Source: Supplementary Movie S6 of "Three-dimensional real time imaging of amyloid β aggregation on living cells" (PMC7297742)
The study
The authors add amyloid β42 (Aβ42) peptide to cultured neuron-like cells, with a small amount of quantum-dot-labelled Aβ40 (QDAβ) as a fluorescent tracer that is incorporated into Aβ42 aggregates, and follow aggregation and cell behaviour live.

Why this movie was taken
It is a wound healing assay. A monolayer of rat PC12 cells treated with nerve growth factor was scratched with a toothpick (0 h), then given new medium. Top row: 1% DMSO control; bottom row: 25 µM Aβ42. 30 nM QDAβ was used with Aβ42; the wording leaves unclear whether the DMSO wells also had it. Left: QD fluorescence, false-coloured red. Right: transmitted light, same field; at the start the cell sheet is on the left and the cleared gap on the right. Inverted widefield microscope, 20× objective, one frame per 10 min for 24 h; clock in h:min. Images were adjusted to a common average intensity, so absolute brightness should be compared with caution. The scale bar is probably 100 µm, as in the matching figure.

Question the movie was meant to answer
How do the cells at the scratch behave over 24 h, and does QD signal change over time or differ across the field and between the two treatments?

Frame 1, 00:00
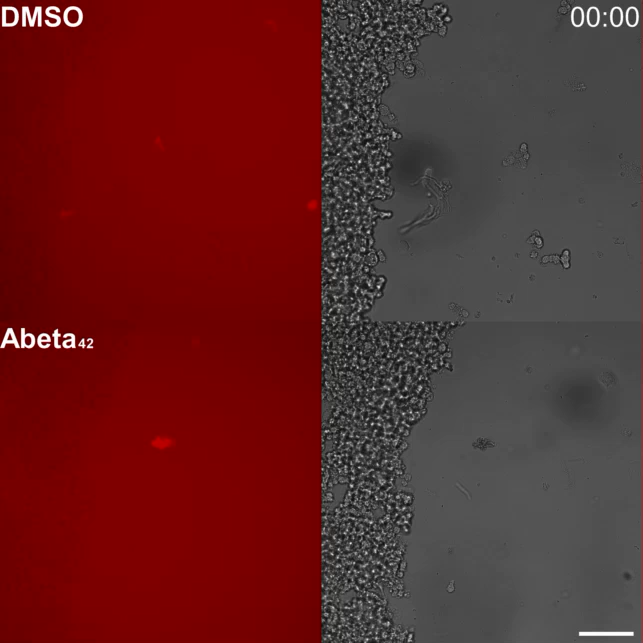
PC12 cells come from a rat adrenal tumour. Nerve growth factor, acting through TrkA, makes them neuron-like and promotes neurite growth, and they typically cling to each other more firmly than to the dish. Here they form a dense sheet of small, rounded cells, freshly torn by the scratch. To close the gap, edge cells must grip the substrate, push out actin-driven protrusions and pull followers along; division may add cells. In other work, Aβ42 assembles from monomers through oligomers into fibrils that bind cell membranes and can impair adhesion and movement. The lower well tests whether that happens here, with QDAβ marking where peptide gathers.

Neither sheet has begun to respond. Both edges are ragged, with rounded cells in clumps and no clear lamellipodia or long neurites entering the gap, which holds only a few stranded cells and fragments.

QD-channel signal is mostly diffuse in both wells, as expected if tracer is still dispersed, though background could look the same. It is slightly weaker over the cells, perhaps because they displace medium or because illumination is uneven. The brightest spot in the Aβ42 well overlies a dark clump in the gap, possibly an early aggregate or tracer-coated debris. The DMSO well also has faint spots, so spots alone do not prove Aβ42 aggregation.

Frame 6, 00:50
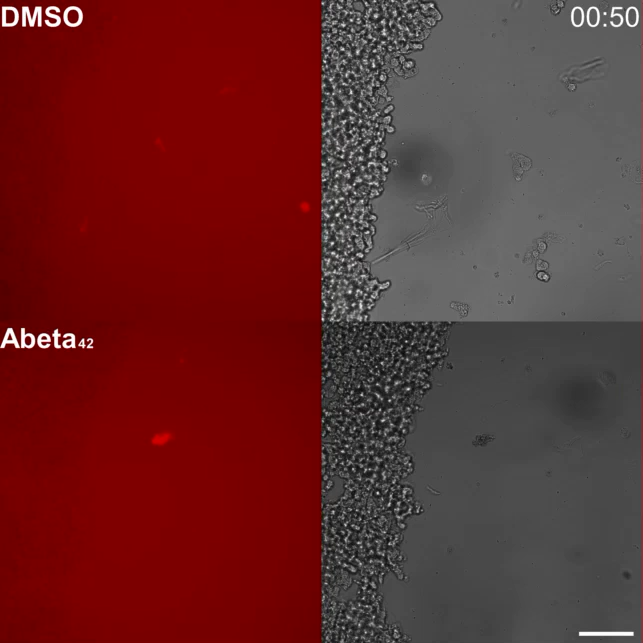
In the first 50 minutes neither sheet has begun to close the gap. Both fronts stay ragged; edge cells shuffle within their clumps, with small bulges forming and small projections pulling back, so local rearrangement and cohesion probably still outweigh outward traction.

The clearest activity is among stranded cells in the DMSO gap. One clump loses its rounded, refractile profile within about 20 minutes and becomes a flat patch, probably as integrin adhesions form and actin spreads the cells over the dish, although a focus change could contribute. Nearby, two small clusters join into a chain by 10 minutes, then bend and regroup, consistent with strong cell–cell adhesion and weak anchorage, though drift may help move them. The Aβ42 gap has too few stranded cells for a fair comparison.

The bright QD spot in the Aβ42 well stays with its dark clump, turning slightly, which supports a discrete labelled particle. No spreading aggregation or clear accumulation on cells is visible yet.

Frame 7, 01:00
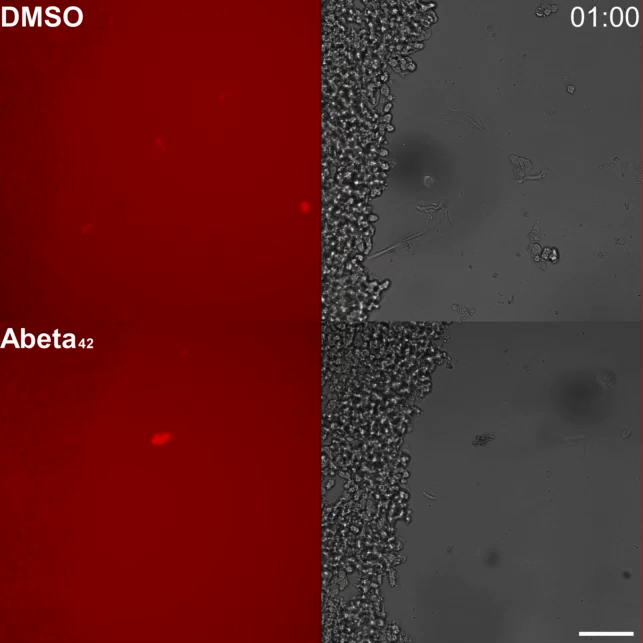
Cells in both fronts are still rearranging within their clumps rather than advancing. The Aβ42 edge even draws back slightly where small groups had projected at mid-height and lower down. This looks like cohesion and actomyosin contraction pulling weakly anchored cells inward, but one 10-minute step cannot attribute it to the peptide.

In the DMSO gap, the small cell chain folds into a tighter group, its two most refractile cells now side by side. Cell–cell adhesion probably still outcompetes grip on the dish. A flat stranded patch gains a side process tens of micrometres long, ending in a fan-like tip. It could be an actin-driven protrusion, but that is very fast for neurite growth, and loose strands are shifting nearby, so attached debris remains possible.

The QD particle in the Aβ42 well is essentially unchanged. The regrouping DMSO cells carry no obvious spot, so there is still no clear tracer accumulation on active cells.

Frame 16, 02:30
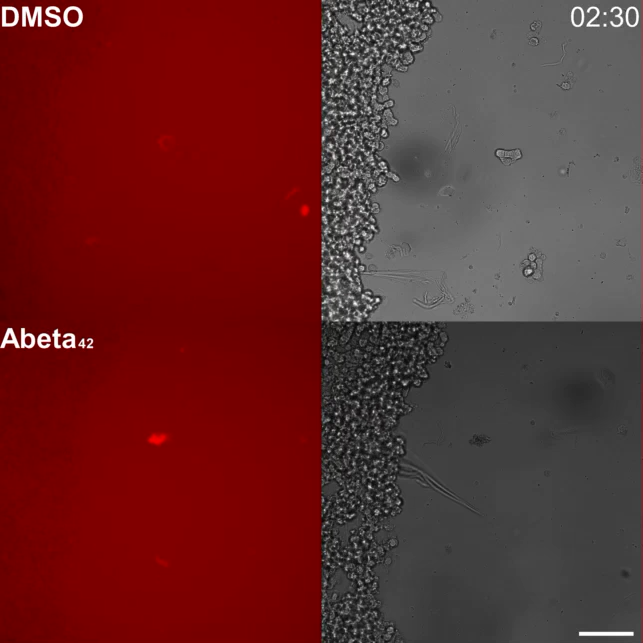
Both sheets are still pulling together rather than closing the gap. Since the scratch, the DMSO front has drawn back about 10 µm on average and the Aβ42 front about 20 µm, and cell-free holes open or widen inside the cell mass, most clearly low in the Aβ42 sheet. Cortical contraction and cell–cell adhesion probably still exceed grip on the dish. The DMSO sheet also opens a hole, so peptide toxicity is not needed to explain this.

In the DMSO gap, the flat patch loses its side process by 01:10, so brief that drifting debris explains it as well as a protrusion. The patch itself then reshapes into a compact, sharper-edged two-ended body, so its early spreading was not stable. The neighbouring cluster keeps rearranging, its refractile cells beside flatter ones.

Loose strands swing too far between frames to be neurites. One drifts over the Aβ42 gap at 02:00, settles against the edge by 02:10 and stays there, giving those cells a possible foothold.

The main QD particle in the Aβ42 well brightens, but so does the brightest DMSO particle, so this is not specific evidence of Aβ42 growth. A faint second spot lies lower in the Aβ42 gap.

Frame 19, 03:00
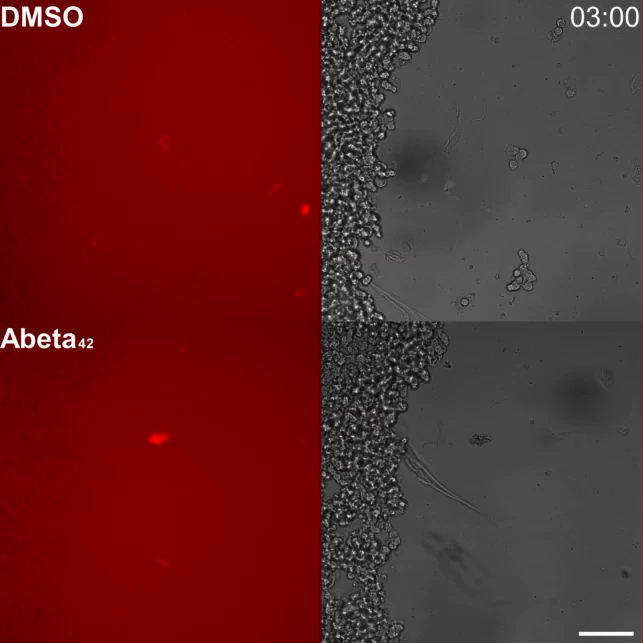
Stranded cells in the DMSO gap are reorganising faster than either sheet. The compact two-ended body balls up by 02:40, opens into three lobes by 02:50, and by 03:00 is three rounded units joined at a flatter centre. The earlier "patch" was therefore probably a few tightly adherent cells rather than one spread cell, although a division cannot be excluded. Changing cortical tension and cell–cell contacts, with weak grip on the dish, would explain this rapid reshaping. The lower cluster does the opposite: it flattens into broader lobes and sends out an elongated arm, suggesting that some of its cells are gaining traction.

Neither front advances measurably. A small projection on the Aβ42 edge pulls back, and holes persist within its sheet, so cohesion still seems to dominate.

The main QD particle in the Aβ42 well is stable. Faint QD-channel objects shift or appear in the DMSO well, but none overlies the active clusters, so tracer uptake or binding there is unsupported.

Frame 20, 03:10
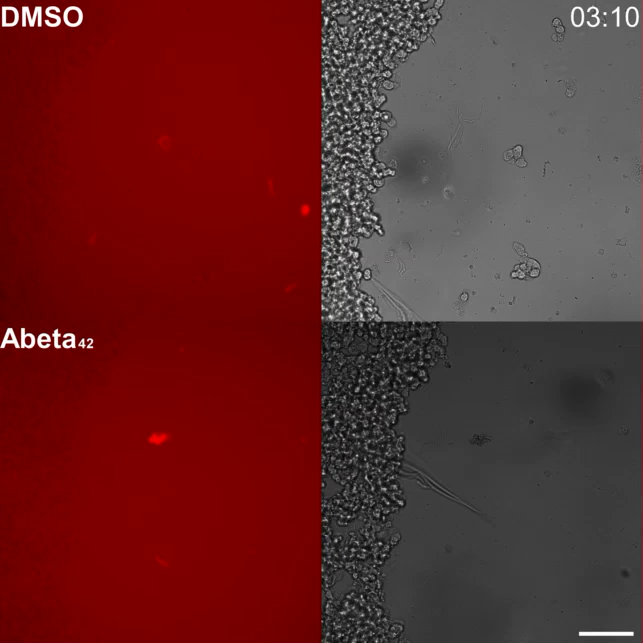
Cells in the lower stranded DMSO cluster are now spreading unevenly. Within 10 minutes its separate lobes on the side away from the sheet merge into one broad, smooth, arched margin, while small refractile cells stay bunched on the opposite side. Actin-driven spreading on new adhesions would produce such an edge, but a large bleb is also possible, and only persistence would favour a lamella. The elongated arm becomes wider and paler, as if that cell is flattening, yet a narrow neck still ties it to the group.

The upper trio keeps three distinct units while they pivot around one another, which supports a few adherent cells rather than one spread cell.

Some DMSO edge cells show pale, flattened lobes, but neither front measurably advances, so local spreading is not yet collective migration.

The main QD particle in the Aβ42 well is unchanged. In the DMSO well, faint elongated QD-channel objects turn and shift away from the active clusters, more like loose debris than cell-bound tracer.

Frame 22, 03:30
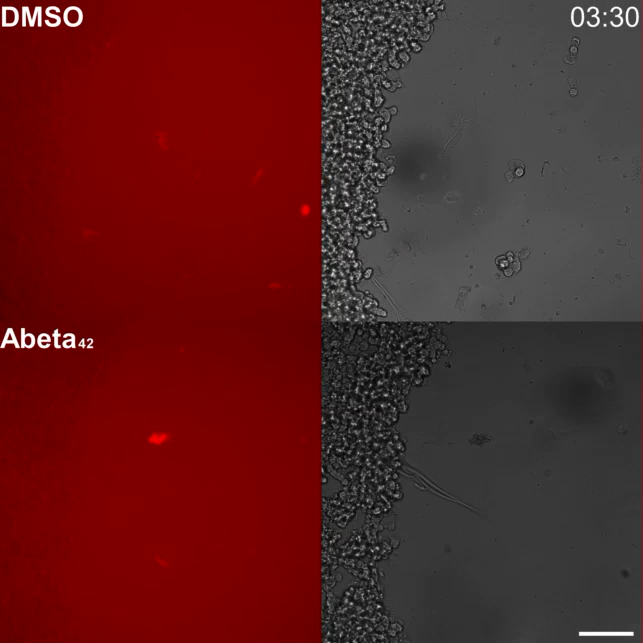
Stranded DMSO cells are giving up their brief spreading and contracting again. In the lower cluster, the broad arched margin survives to 03:20, then by 03:30 breaks up into rounded lobes packed like a rosette, while its paler arm draws in against the group. The margin was therefore a transient spread or large bleb, not a lasting lamella. Cortical actomyosin tension and cell–cell adhesion probably overcame new, weak adhesions. The whole cluster also shifts about 30 µm toward the sheet, but drift or rolling could contribute.

The upper trio diverges mostly after 03:20: one member becomes a small, round, refractile cell beside two paler, flatter ones. Detachment, mitotic rounding or a change in focal height could explain this; no division is seen.

Neither front closes the gap, and holes persist in the lower Aβ42 sheet. The main QD particle there stays put. In the DMSO well, a faint QD-channel glow now overlies the trio's newly rounded cell. It could be bound tracer, autofluorescence or background light bent by the rounded cell. Other faint elongated objects keep turning and drifting away from the cells.

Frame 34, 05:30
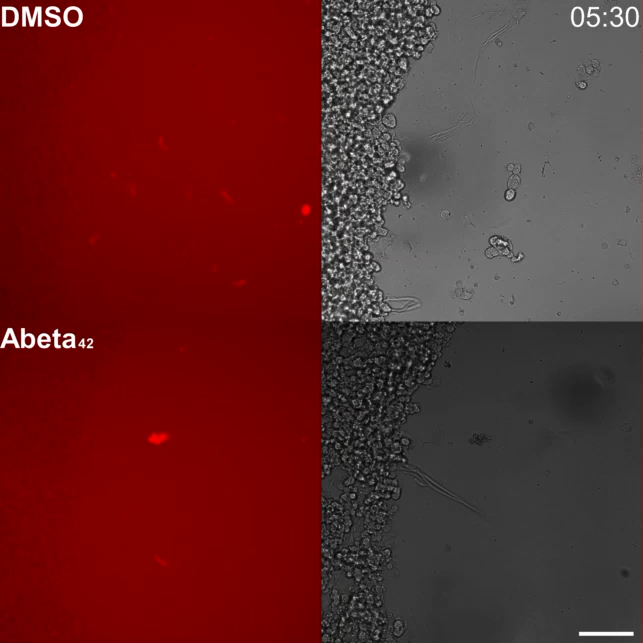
The DMSO sheet is beginning to fill its deepest recesses. Its front gains about 15 µm on average and up to about 45 µm along its lower part, where the margin becomes smoother, probably as cells loosen from clumps and press into free space, with little true crawling into the gap. The Aβ42 front hardly moves on average, with small outward bulges higher up. Lower down its holes lengthen and join, leaving thinner cell strands. That fits continued contraction or cell loss; a peptide effect is possible, but this region was already torn.

The stranded DMSO trio balls up by 04:30, reopens, compacts again by 05:10, then lies as a short chain at 05:30. These reversals suggest fluctuating cortical tension with weak anchorage. The lower cluster also compacts by 05:10 before elongating.

The Aβ42 well's two QD particles stay fixed. Faint objects become more numerous in the DMSO well. A faint glow follows the trio's refractile cell as that cell moves between 05:00 and 05:30, so it belongs to the cell. Autofluorescence, or light bent by a rounded cell, explains it as well as bound tracer does.

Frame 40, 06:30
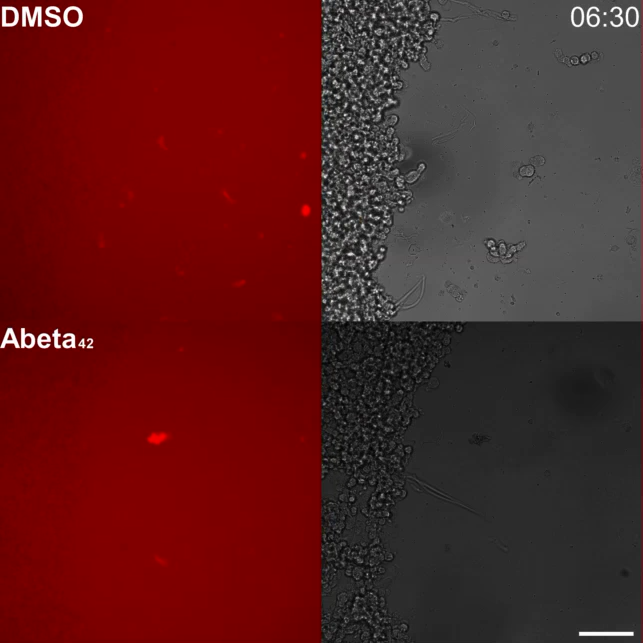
Individual DMSO edge cells are beginning to reach into the gap, though the sheet as a whole gains only about 8 µm on average. At mid-height, a rounded bulge becomes a narrow two-lobed projection about 40 µm long between 06:20 and 06:30. Protrusion or loosening of a cell pair could explain it; only persistence would show real traction.

The Aβ42 sheet also bulges slightly outward higher up, while its lower holes widen and leave thinner bridges. This regional contrast within one well suggests that local damage and attachment matter, whether or not peptide contributes.

Stranded DMSO cells keep switching shape. The lower cluster compacts, opens into a many-lobed rosette at 05:50, compacts again, then extends an arm by 06:30. Cell rearrangement or reversible cortical blebbing would fit. The trio contracts into two evident bodies by 05:40, then one becomes paler and flatter.

A faint QD-channel glow still moves with the former trio, weakest once its cells look flatter and paler. That link to cell rounding favours autofluorescence or light bent by thick cells over peptide uptake. Faint discrete spots also increase in the DMSO well. The Aβ42 particles remain fixed.

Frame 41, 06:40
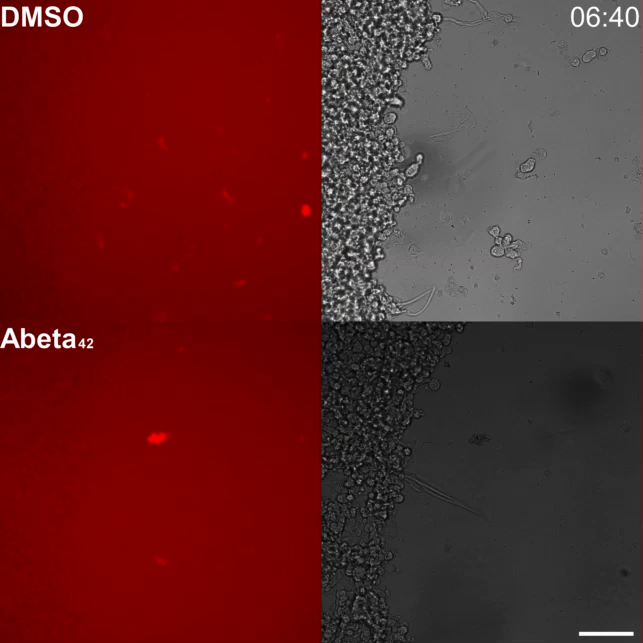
The DMSO edge projection persists but is pivoting rather than extending. Its tip swings about 20 µm along the front, with no further reach into the gap, while the constriction between its larger body and small round end sharpens. This looks more like a weakly anchored cell pair, or a cell with a large bleb, than a crawling leader. A late division could also leave such a neck, but no mitosis was seen.

The lower stranded cluster opens quickly. Its compact row becomes a loose rosette of distinct rounded bodies joined near the centre, with a curled process on the side away from the sheet. Separate bodies favour cell rearrangement over blebbing of one cell, probably through loosened contacts and shifting cortical tension. The former trio's refractile cell changes from round to oval beside its paler neighbour, again without clear translocation.

Neither front measurably advances, and the lower Aβ42 holes remain. The Aβ42 QD particles are unchanged; DMSO spots still do not mark the reshaping cells.

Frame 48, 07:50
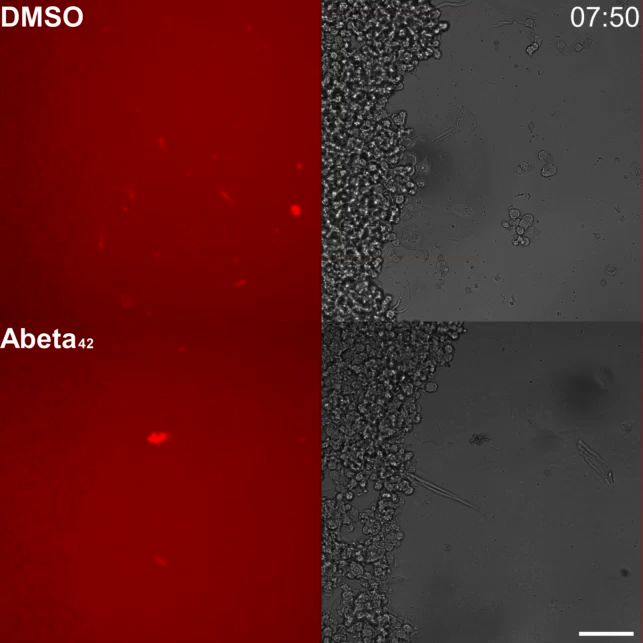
The DMSO front rearranges by local bulging rather than through a leader cell. Its two-lobed projection shortens and becomes hard to separate from neighbouring rounded cells by 07:30, while the margin bulges out in some places and pulls in at others, for only a few micrometres of average gain. Sustained crawling would have kept the projection extending. The Aβ42 front moves at least as far, about 10 µm on average, including beside its damaged lower region, so treated cells are not yet held back. They also look flatter and less refractile than before, probably from spreading, though material settling over them could contribute.

Among stranded DMSO cells, the lower rosette packs tightly by 07:00, lengthens by 07:20, then reopens, ending roughly 25 µm farther from the sheet. Nearby debris barely moves, favouring weak crawling or rolling over general drift. The trio's third body reappears, then separates as the other two move away together, showing that cell–cell contacts can release.

The brightest DMSO QD spot shifts toward the sheet without an obvious cell beneath it, while the Aβ42 particles stay fixed. A loose fibre that drifts into the far Aβ42 gap carries no clear QD signal.

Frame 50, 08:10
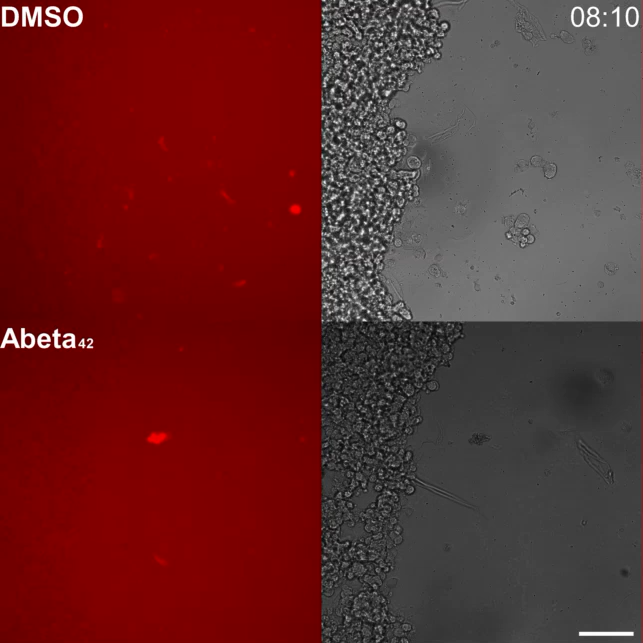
The DMSO edge is still rearranging in separate groups rather than advancing as a front. At mid-height, one cell elongates into a short, blunt projection by 08:00, and by 08:10 a large, smooth, round cell sits beside it, with almost no net gain in reach. Lower down, a small group bulges out by roughly 25 µm, while a single round cell stands just clear of the margin, consistent with loosened contacts. The Aβ42 edge and its holes barely change, but 20 minutes is too short to infer inhibition.

The stranded DMSO rosette draws in by 08:00, then its small refractile cells regroup beneath a larger, paler one. The separated third body comes back close to the pair as the pair's nearer cell shifts toward it, so their separation was not lasting. Farther up, a pale clump with strands appears within one or two frames, too fast for crawling; drift is likelier.

The Aβ42 QD particles stay fixed. A small DMSO spot shifts about 20 µm with no evident cell beneath it, again suggesting loose material.

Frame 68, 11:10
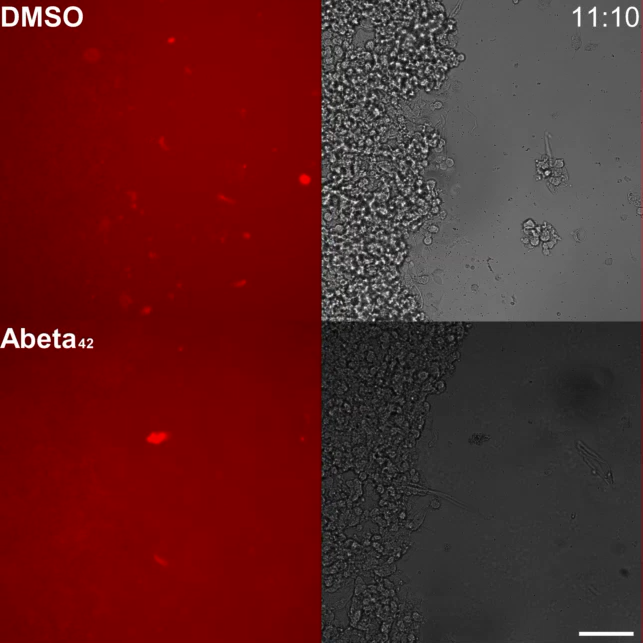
The DMSO front speeds up to roughly 15 µm per hour, gaining about 45 µm on average over three hours (15–75 µm by position), with pale, flattened cells entering its upper recess. The Aβ42 front gains about 20 µm (0–40 µm), reaching farthest where flatter cells appear beside the edge fibre by 10:40. Growing adhesion and actin-driven spreading probably now offset cohesion. The Aβ42 advance is clearly smaller here, but one uneven field cannot establish inhibition. Its lower holes partly fill with flatter cells, so those cells can still spread.

In the DMSO gap, the pale clump approaches the pair and probably merges with it by 09:40; by 11:10 a lobed cluster carries a process about 50 µm long, although attached debris could mimic one. The lower rosette compacts around 09:40, then reopens.

Peptide is probably starting to aggregate around Aβ42-treated cells. By 11:10 their QD signal, until now smooth or slightly weaker over cells, becomes patchy, with several patches near the front, and fine granules begin to show on the open dish. The DMSO sheet shows neither, only more discrete spots, which argues against autofluorescence alone. The main Aβ42 particle stays fixed.

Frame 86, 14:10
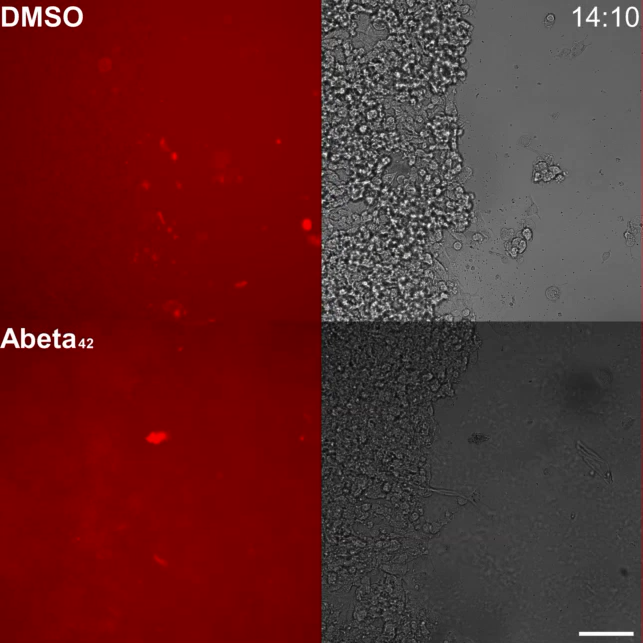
Both sheets keep closing the gap, now by spreading as well as loosening. The DMSO front gains about 50 µm on average (20–90 µm), filling its upper recess and straightening, while thin areas open behind it. Cells are therefore probably redistributing outward from dense clumps; any added cells from division cannot be judged here.

The Aβ42 front gains about 20 µm (0–40 µm). Flattened cells extend along and beneath the edge fibre, and by 14:10 they bridge its outer part to the sheet, so the fibre probably serves as an adhesive guide. The slower advance suggests, but does not establish, inhibition.

The lower stranded DMSO cluster elongates and shifts about 40 µm toward the sheet, whereas the upper one compacts and loses its process. A flat, triangular cell with thin processes appears between them, good evidence of firm grip.

QD signal grows into a cloud over the Aβ42 sheet, brightest in patches within about 100 µm of its edge, and the bare dish becomes granular. Peptide is probably aggregating around these cells and settling as a film. The DMSO sheet has no such cloud. Its brightest QD spot moves about 80 µm by 12:40, then stops, overlying a small cell-like object at 14:10.

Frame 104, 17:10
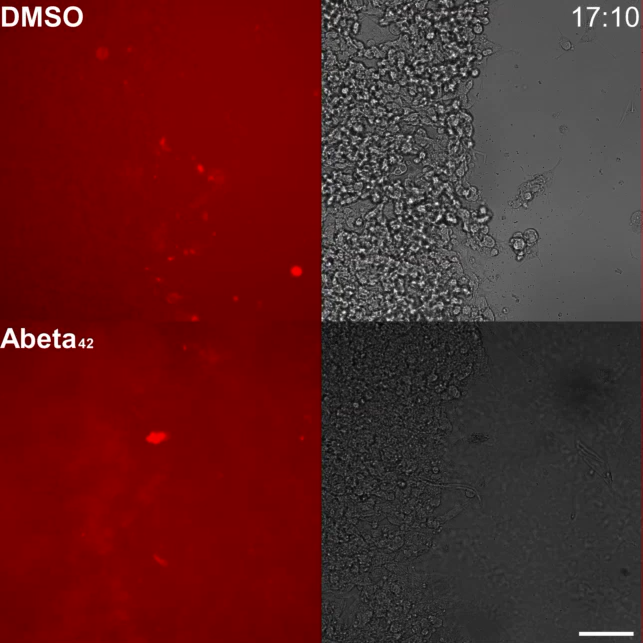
Both sheets are still spreading, and DMSO cells reach farther. Most of the DMSO front gains roughly 10–60 µm, fastest low down, where flattened cells precede rounded clumps. At mid-height, the margin becomes smooth and drawn out from 14:40, as if tension links its edge cells. Below it, a lobed projection halves its distance to the lower stranded cluster.

The Aβ42 front gains about 20 µm (0–30 µm) and its holes fill further, so its cells remain mobile. The edge fibre's outer part bends, perhaps pulled by cells attached to it. A thin process begins to extend from the upper front.

The upper stranded DMSO cluster elongates from 16:10 and moves about 50 µm toward the sheet, suggesting traction. The lower one sheds a round cell by 14:40, which pairs with a drifting cell and moves over 100 µm away by 16:50, showing how weakly some cells are held.

The QD cloud over the Aβ42 sheet strengthens, and patches appear over cells on the fibre and in the far upper gap, so tracer gathers where cells are. In brain endothelial cells, such aggregates anchor cells to the dish and suppress motility (PMC8685982). In the DMSO well, faint spots travel with the upper cluster, while the brightest spot moves about 90 µm with no cell beneath it.

